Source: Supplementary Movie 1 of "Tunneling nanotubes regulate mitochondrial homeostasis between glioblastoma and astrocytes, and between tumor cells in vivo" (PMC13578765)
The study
The authors film living cultured glioblastoma cells, alone or together with astrocytes, and tumors in live mice. They study tunneling nanotubes (TNTs), thin membrane bridges between distant cells, and ask how these relate to mitochondria in the connected cells.

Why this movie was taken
It is part of the basic live description of TNTs, since chemical fixation can break the thinner ones. Human U251 glioblastoma cells in ordinary 2D culture, with no drug treatment described, carry two markers: mitoDsRED (mitochondria, red) and LifeAct-iRFP670 (F-actin, shown in cyan). It is a single merged panel from a spinning-disk confocal microscope; samples were acquired as z-stacks. The printed clock (h:min) runs from 00:00 to 02:18, with frames about 2 min apart. Scale bar 20 µm. The paper identifies thin actin-containing connections between cells in this movie as TNTs.

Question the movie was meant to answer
What do the connections between the cells and the mitochondrial signal in and around them do over time?

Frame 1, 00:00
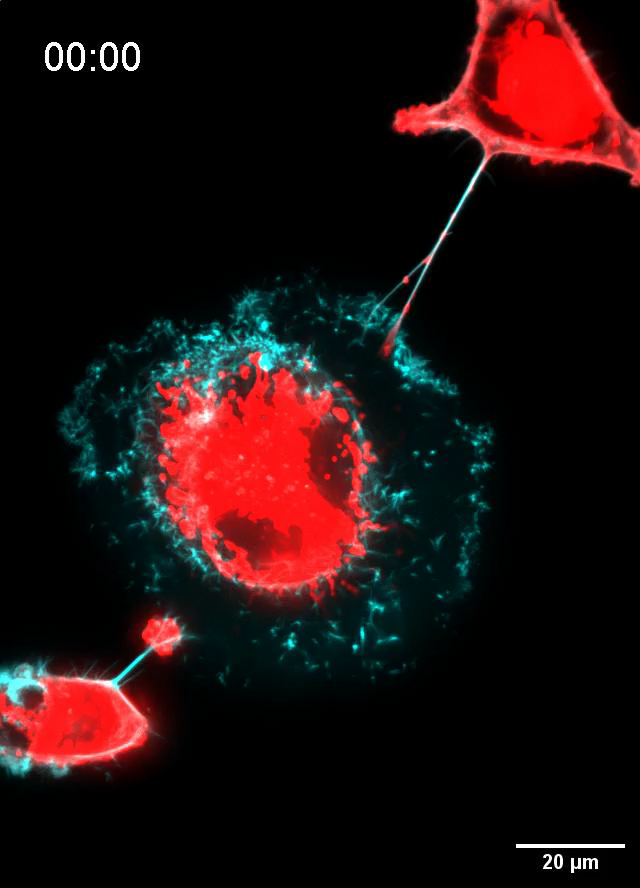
Three U251 glioblastoma cells sit far enough apart that only thin processes bridge the gaps. LifeAct marks the F-actin that supports these processes, and mitoDsRED marks mitochondria. In other work, TNTs are actin-based tubes held off the substrate that can join two cytoplasms and carry organelles. The movie can test whether these links persist and whether mitochondrial signal moves along them, though with the same markers in every cell, the donor will be hard to prove.

The central cell is widely spread, its mitochondria crowded around the cell centre and its thin lamella studded with short actin clusters, probably ruffles and microspikes. A straight, apparently taut actin thread of about 40 µm runs from a corner of the upper cell to this lamella, forking before it arrives. Small mitoDsRED beads lie along it and a wedge of signal fills its end, so cargo may already be inside. The lower cell extends a shorter actin stalk capped by a lobed, mitoDsRED-rich swelling near the central cell's margin; whether it is joined to that cell is unclear. Signal also fills the upper cell's cortex, so some of the reporter is probably unimported and in the cytosol, and saturation hides individual mitochondria. Not every bright bead need be a mitochondrion.

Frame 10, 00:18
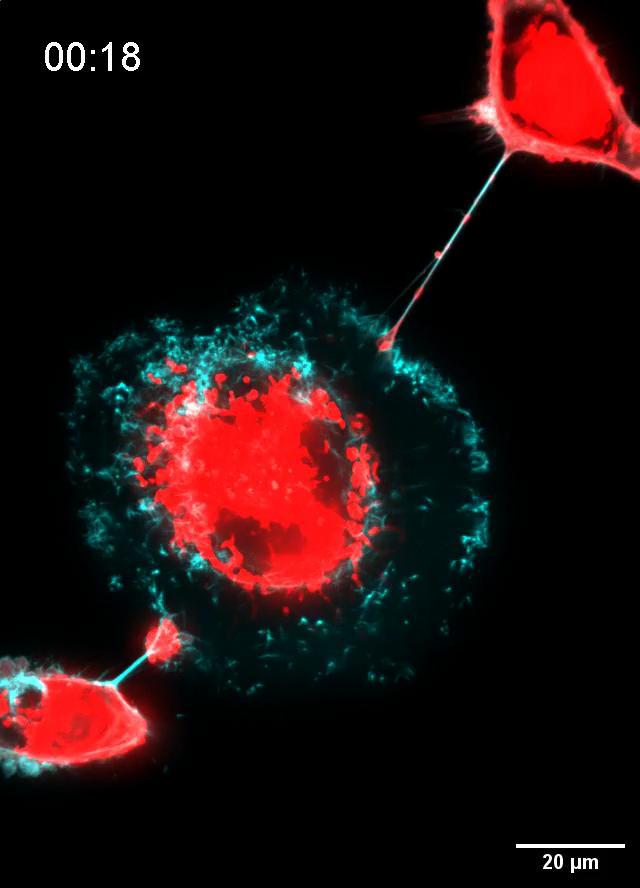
The long TNT holds while the upper cell pulls back. That cell draws in its side process by more than 10 µm, mostly after 00:08, leaving fine actin strands that are probably retraction fibres. Its TNT-bearing corner shifts about 4 µm, yet the TNT stays straight and lengthens only slightly, pivoting on a nearly fixed foot at the central cell. This fits a tether under tension with a firm anchorage, but does not show open cytoplasm.

The fork narrows as its side strand thins, probably zippering onto the main thread. The mitoDsRED beads creep toward the upper cell unequally: the side-strand bead gains about 4 µm on that cell's corner, beads on the upper shaft 1–2 µm, and the one nearest the foot under 1 µm. Since most gain on a corner that is itself receding, towing by that cell cannot be the whole cause. At no more than 0.25 µm/min they are also far slower than mitochondria in PC12-cell TNTs, which reach about 80 nm/s (PMC4572865). The innermost bead comes within 2 µm of the corner; entry is unresolved.

In the central cell, peripheral actin ruffles come and go, one gathering around the foot at 00:18, and some finger-like mitochondria become rounder, perhaps by fission or swelling. The lower stalk shortens, its cap now about 7 µm from the lower cell instead of 9 µm.

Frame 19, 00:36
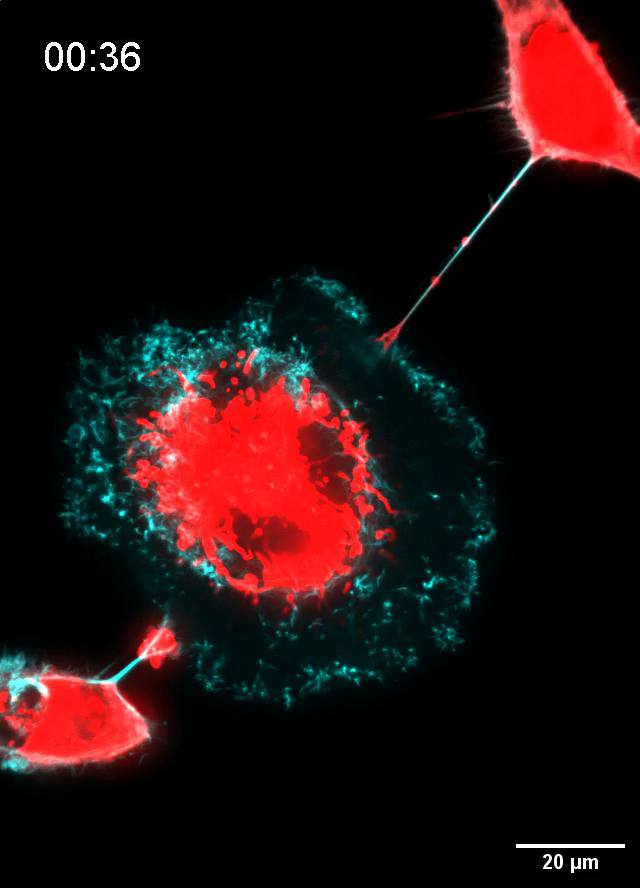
The upper cell's continued retreat swings and slightly stretches the long TNT without breaking it. Its attachment corner moves about 5 µm, while the bridge pivots on the same foot. The side strand has merged into the shaft, supporting zippering and leaving its bead on the main thread. Between 00:20 and 00:22 that cell's marginal blebs vanish and the gaps around its mitochondria fill with signal, probably because it changes thickness, as the other cells look unchanged.

The three clearest mitoDsRED beads each gain about 3 µm on the retreating corner, at 0.12–0.18 µm/min. Stretching would leave them further from it, so something draws them along the tube. LifeAct-bright features on the shaft move with them, including a crest at the former side-strand bead and a small actin spike on the leading bead, which favours actin or membrane flow over independent motor runs. The innermost bead seen earlier blends into the bright corner by about 00:24, so entry is possible but unresolved. The foot's signal fades, then returns at 00:36, possibly through a focal shift, so this is not evidence of delivery.

The central cell pushes out an actin-rich lobe beside the foot. Its peripheral mitochondria again extend slender tubules, so the earlier rounding was not lasting fragmentation. The lower stalk stays intact while its cap draws about 1 µm closer to the lower cell.

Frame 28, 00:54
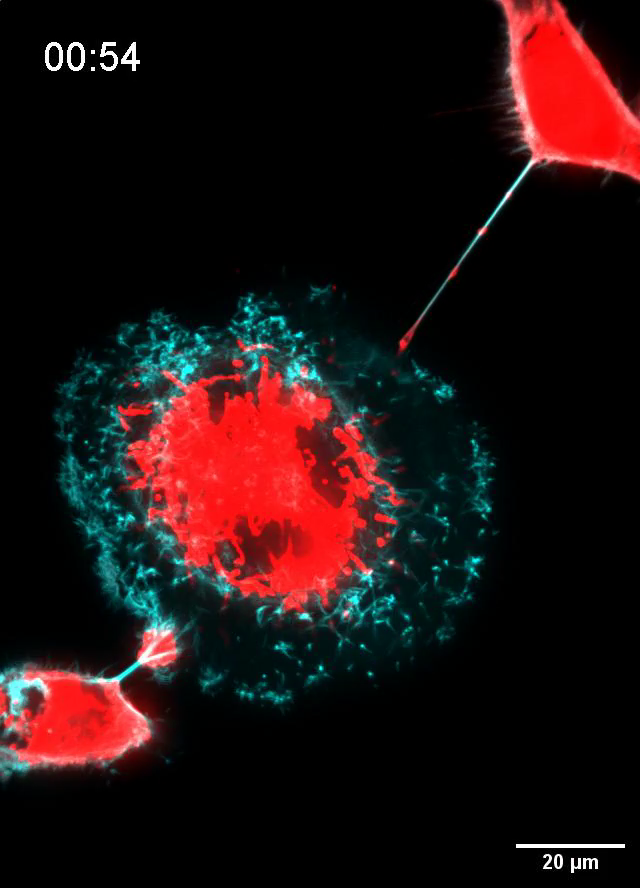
The TNT carries its mitoDsRED cargo toward an upper cell that has stopped retreating. Its attachment corner barely moves, yet the three clear beads advance about 4 µm in lockstep, keeping their spacing. At 0.2 µm/min with no retreat to tow them, this conveyor-like motion favours actin or membrane flow, and the LifeAct-rich part of the shaft draws back toward the upper cell as well. A fourth, fainter bead ahead of them closes to about 3 µm from the corner and blends into the bright base of the bridge by 00:46–00:50; whether it enters the cell is unresolved.

At the other end, the central cell sends an actin-rich ruffle past the foot, peaking around 00:42 and quickly fading. The splayed foot then gathers into one narrow, mitoDsRED-filled tip and slides about 3 µm, while the TNT shortens by 1–2 µm. Some anchoring roots probably released or merged; its continued straightness suggests it is still held there, but not that its lumen is open. From 00:52 a faint round mitoDsRED spot lies 3–4 µm behind this tip, over or inside the central lamella. It may have been left by the withdrawing foot, or be the central cell's own.

The central cell also spreads its lamella toward the lower cell, reaching the stalk's cap by 00:52–00:54. This looks like contact, though overlap in the merged image is possible. Its peripheral mitochondria lengthen into tubules.

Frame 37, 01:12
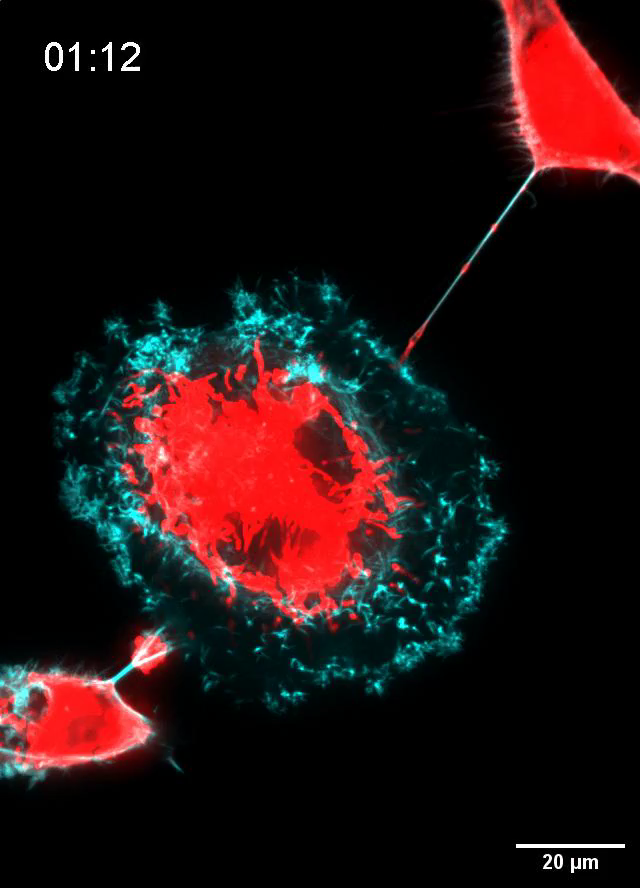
The TNT keeps moving its mitoDsRED cargo toward the upper cell, and the signal at the foot now joins in. The former wedge becomes a spindle about 3 µm nearer the upper cell, trailing a thin tail to the foot. The leading bead advances from about 8 to 5 µm from the attachment corner, and the two behind it gain about 2.5 µm with their spacing unchanged. That is about 0.15–0.2 µm/min, with little stretching of the bridge, so slow actin or membrane flow still seems likeliest. Whether the spindle's material came from the central cell or was already in the tube cannot be told, and no clear entry into the upper cell is visible. The faint spot behind the foot stays put and fades by about 01:04.

The central cell pushes an actin-rich ruffle around the foot from about 01:00, densest there at 01:04–01:06, then largely dispersed by 01:12. The cargo does not reverse, so local protrusion does not visibly drive import into this cell. Near the lower stalk, actin clusters at its margin thin out, so the contact I suggested earlier was transient or mere overlap. The stalk persists but is shorter, its cap now about 5 µm from the lower cell.

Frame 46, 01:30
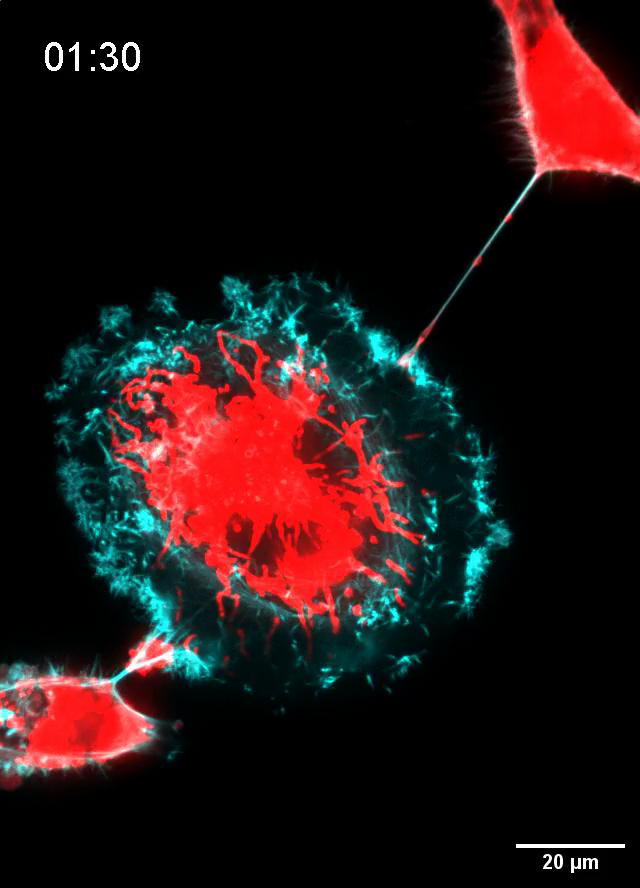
The long TNT brings its leading mitoDsRED bead to the upper cell's end, even as the central cell builds dense actin around the foot. This bead closes to under 3 µm from the nearly stationary attachment corner, then blends into the bright base of the bridge at 01:26–01:30. That is arrival at the upper cell's edge; entry is not resolved. The two beads behind it gain about 2–3 µm and the spindle about 2 µm, roughly 0.12–0.17 µm/min, while the bridge's length hardly changes. Slow actin or membrane flow still fits, though the spacing grows slightly, so the conveyor may not be perfectly rigid.

At 01:14–01:16 a small round mitoDsRED spot appears beside the foot's tail, lingers in the central lamella and by 01:28 abuts the foot. It could have come off the foot or be a mitochondrial fragment of the central cell.

From about 01:20 the central cell gathers its scattered actin clusters into dense patches along its margin, flanking the foot by 01:28–01:30. This may reinforce the anchorage. Its lamella also re-engages the lower stalk from about 01:24: actin now surrounds the cap, whose outer end elongates into it, making contact more likely, though cytoplasmic continuity remains unproven. Peripheral mitochondria meanwhile lengthen into branched and looped tubules, probably along microtubules, but none visibly enters either bridge.

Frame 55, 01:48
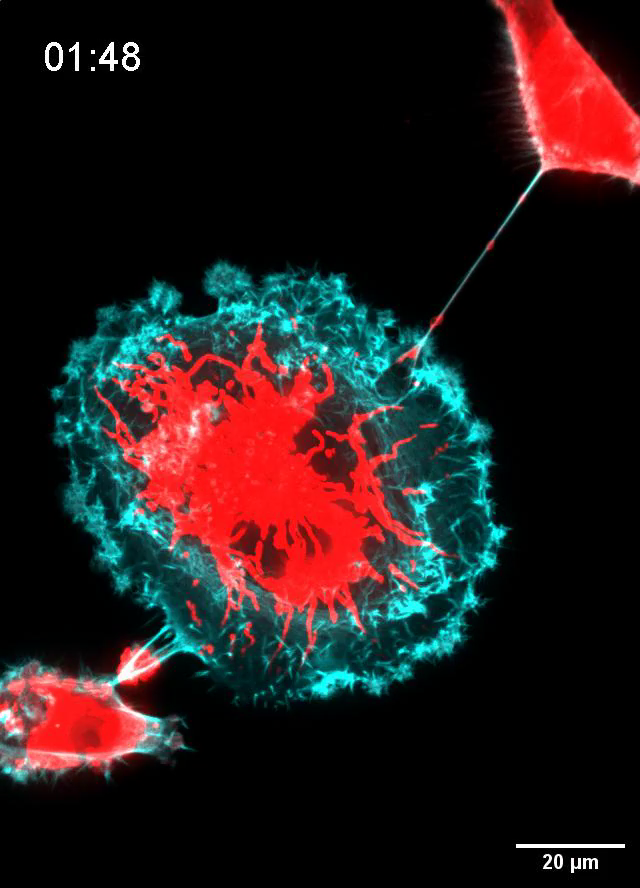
The long TNT keeps conveying mitoDsRED cargo toward the upper cell while its base reorganises. The two remaining clear beads gain about 3 µm on the corner and the trailing spindle, now rounded into a bead, gains 2–3 µm. Their rate is 0.15–0.2 µm/min, and none of them has yet reached the upper cell. Behind them, the mitoDsRED wedge at the foot broadens, and the foot splays into several roots running back over or into the central lamella. This may be fresh loading, but no mitochondrial tubule visibly connects to it, and a focal shift could contribute. The small round mitoDsRED spot parts from the foot again and sits 2–5 µm behind it beside one root, shifting inward and not up the tube.

The central cell joins its separate actin patches into a nearly continuous ruffling rim, probably through broader Arp2/3-type assembly. As actin clears around the lower cap, the cap draws back to within about 1 µm of the lower cell, exposing several straight actin cables to the central margin. That strengthens the case for physical attachment under tension, though not for an open channel. The lower cell meanwhile pushes out an actin-rich protrusion of about 5 µm from its free end, between about 01:38 and 01:48, so it is extending elsewhere while it shortens this stalk.

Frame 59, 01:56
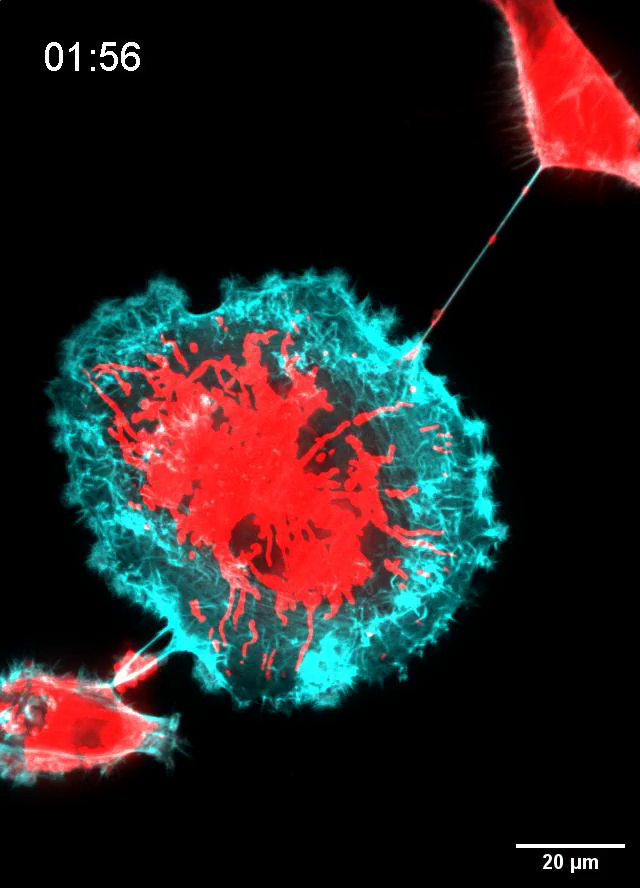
The central cell advances its lamella around the long TNT's foot, as dense actin fills the gaps between the splayed roots by 01:54–01:56. This probably broadens the anchorage, while the bridge stays straight. The mitoDsRED wedge there is largely covered by actin instead of moving up the tube, which weakens my suggestion of fresh loading. Ahead of it, the two leading beads gain about 1.7 and 1.2 µm on the upper cell's corner in 8 min, a steady 0.15–0.2 µm/min, while the rear bead gains less than 1 µm, so only the back of the conveyor is slowing. None visibly enters the upper cell, the first still lying over 5 µm from its corner.

The central cell also concentrates actin at its margin near the lower stalk, where the cables draw together into fewer, thicker strands, probably by bundling under tension, and the mitoDsRED-rich cap comes to rest against the lower cell's edge. The central cell's peripheral mitochondria rearrange: one radial tubule separates from the branched network and lines up with another, while short pieces appear nearby, consistent with fission. That tubule's tip still lies about 8–9 µm short of the TNT foot, so it is not supplying the bridge here.

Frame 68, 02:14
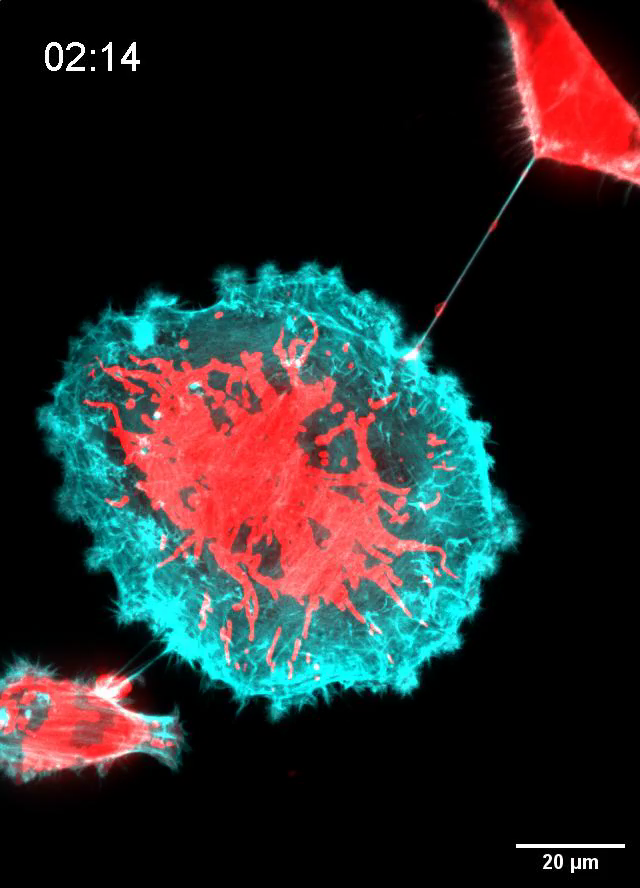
The long TNT stays anchored as its upper cell retreats again, about 2 µm, lengthening the bridge only slightly. Both leading mitoDsRED beads gain about 1.5 µm on the attachment corner and the rear bead almost nothing, so the conveyor slows to about 0.09 µm/min and has nearly stalled at the back. The first bead stretches into a streak but still lies about 4 µm from the corner, so it has not entered the upper cell. The splayed foot condenses into a compact actin node with mitoDsRED signal, perhaps a firmer anchorage. The small round mitoDsRED spot behind it moves several micrometres inward through the central lamella, away from the bridge. The central cell's nearest mitochondrial tubule retracts and leaves short pieces by 02:14, so it is not feeding the bridge.

The lower cell draws the stalk's mitoDsRED-rich cap back against its body by about 5 µm, leaving thin, taut actin threads to the central cell. Cargo here is withdrawn, not delivered. Both cells show more straight actin cables, even across their nuclei, consistent with contractility, though a focal plane drifting toward the cells' undersides would look similar. The central cell's lower ruffle disperses behind a newly advanced actin rim.

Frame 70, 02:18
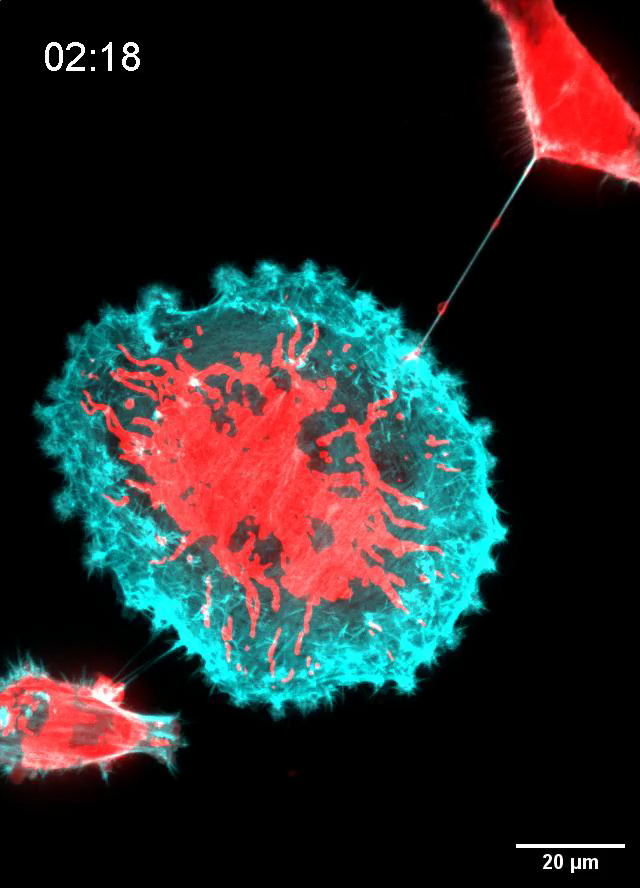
The long TNT outlasts the recording, still straight and anchored at both ends after 2 h 18 min. Its mitoDsRED beads gain about 0.5–1 µm on the upper cell's corner, so the conveyor creeps on at 0.1–0.2 µm/min. The first bead, now about 3 µm from the corner, is blending into the bright base of the bridge; entry is plausible but unresolved. At the foot, the compact actin node loosens slightly, too small and brief a change to show weaker anchorage. The small round mitoDsRED spot behind it now lies well inside the central cell, beside that cell's own mitochondria.

The central cell's nearest mitochondrial tubule re-extends, apparently rejoining a short piece, but ends about 8 µm short of the foot. Its earlier retraction was reversible, and it still supplies no visible cargo.

The lower connection's threads thin and lengthen as the central margin draws back, probably under tension, while its mitoDsRED cap stays with the lower cell. Overall, the movie shows a durable link and slow directional movement within it, carrying beads as far as the upper cell's edge, not proven mitochondrial transfer.

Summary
Thin, tense F-actin bridges keep separated U251 cells linked while the cells retract, ruffle and spread. The long TNT, about 41–44 µm, persists from 00:00 to 02:18. It first pivots as the upper cell retreats, and its side strand merges into the shaft by 00:36. MitoDsRED beads in or on it creep toward the upper cell almost throughout, mostly at 0.1–0.2 µm/min, slowing after about 01:56. They reach the upper cell's end one after another and blend into the bright base of the bridge, at about 00:24, 00:50, 01:28 and 02:18. The LifeAct-rich part of the shaft recedes the same way, from about 25 µm to under 10 µm from the upper cell, so actin or membrane flow probably carries the beads.

The central cell remodels the TNT's foot several times without breaking the link, with ruffles passing it at about 00:18, 00:42 and 01:04. Its rounded peripheral mitochondria lengthen into tubules, clearly so by 01:30, but none visibly enters a bridge. Small round mitoDsRED spots appear beside the foot, and the later one moves into the central cell (01:16 to 02:18). Its scattered actin clusters become a dense network by 01:56.

The lower cell shortens its stalk all along: the cap lies about 9 µm away at 00:00, 5 µm at 01:12 and against the cell by 01:56, leaving only thin threads to the central margin by 02:18.

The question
The movie answers this partly. It clearly shows that an actin-containing connection can last at least 2 h 18 min and adjust to cell movement (00:00, 00:36, 02:18). It also shows mitoDsRED signal moving slowly along that bridge, away from the central cell and as far as the upper cell's edge (00:36, 01:30, 01:56). The lower connection also moves its cargo, back toward the cell that extends it (00:00, 01:12, 02:18).

The study presents this movie as mitochondrial transfer, but completed transfer is not resolved. Each bead is lost in the bright signal 2–3 µm or less from the corner, so entry is plausible but unseen. Every cell carries the same markers, so donor and recipient cannot be assigned, and neither open cytoplasm nor intact mitochondria in the beads is demonstrated.

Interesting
1. The TNT may belong to the upper cell. Its foot holds diffuse mitoDsRED like that cell's cortex (00:00, 00:36), its LifeAct is densest at that end, and the lower stalk likewise draws its cap home. The beads could be returning along a closed-ended protrusion. Confidence is low to moderate; differently coloured cells, a photoactivated cytosolic dye and electron microscopy of the foot would test it.

2. The beads move in near-lockstep, at about 2–3 nm/s, whereas mitochondria in PC12-cell TNTs reach about 80 nm/s (PMC4572865) and cargo in the same study's Movies 2 and 6 moves at roughly 1 µm/min. LifeAct features travel with them, and actin peaks also drift toward the base in pulled axonal membrane tubes (PMC13578904). This suggests retrograde flow. Confidence is moderate; bleach marks on LifeAct and a membrane dye could reveal which layer moves, alongside myosin and microtubule inhibitors. A second mitochondrial marker would check bead identity.

3. The central cell extends its mitochondria and later builds its actin network. This could reflect spreading, or recovery from (or response to) imaging stress. The change is clear, its cause is not. Fibres appear over the nuclei of the central and lower cells together late on, so focal drift probably exaggerates the actin gain. Lower light doses, full z-stacks and a microtubule marker would help.

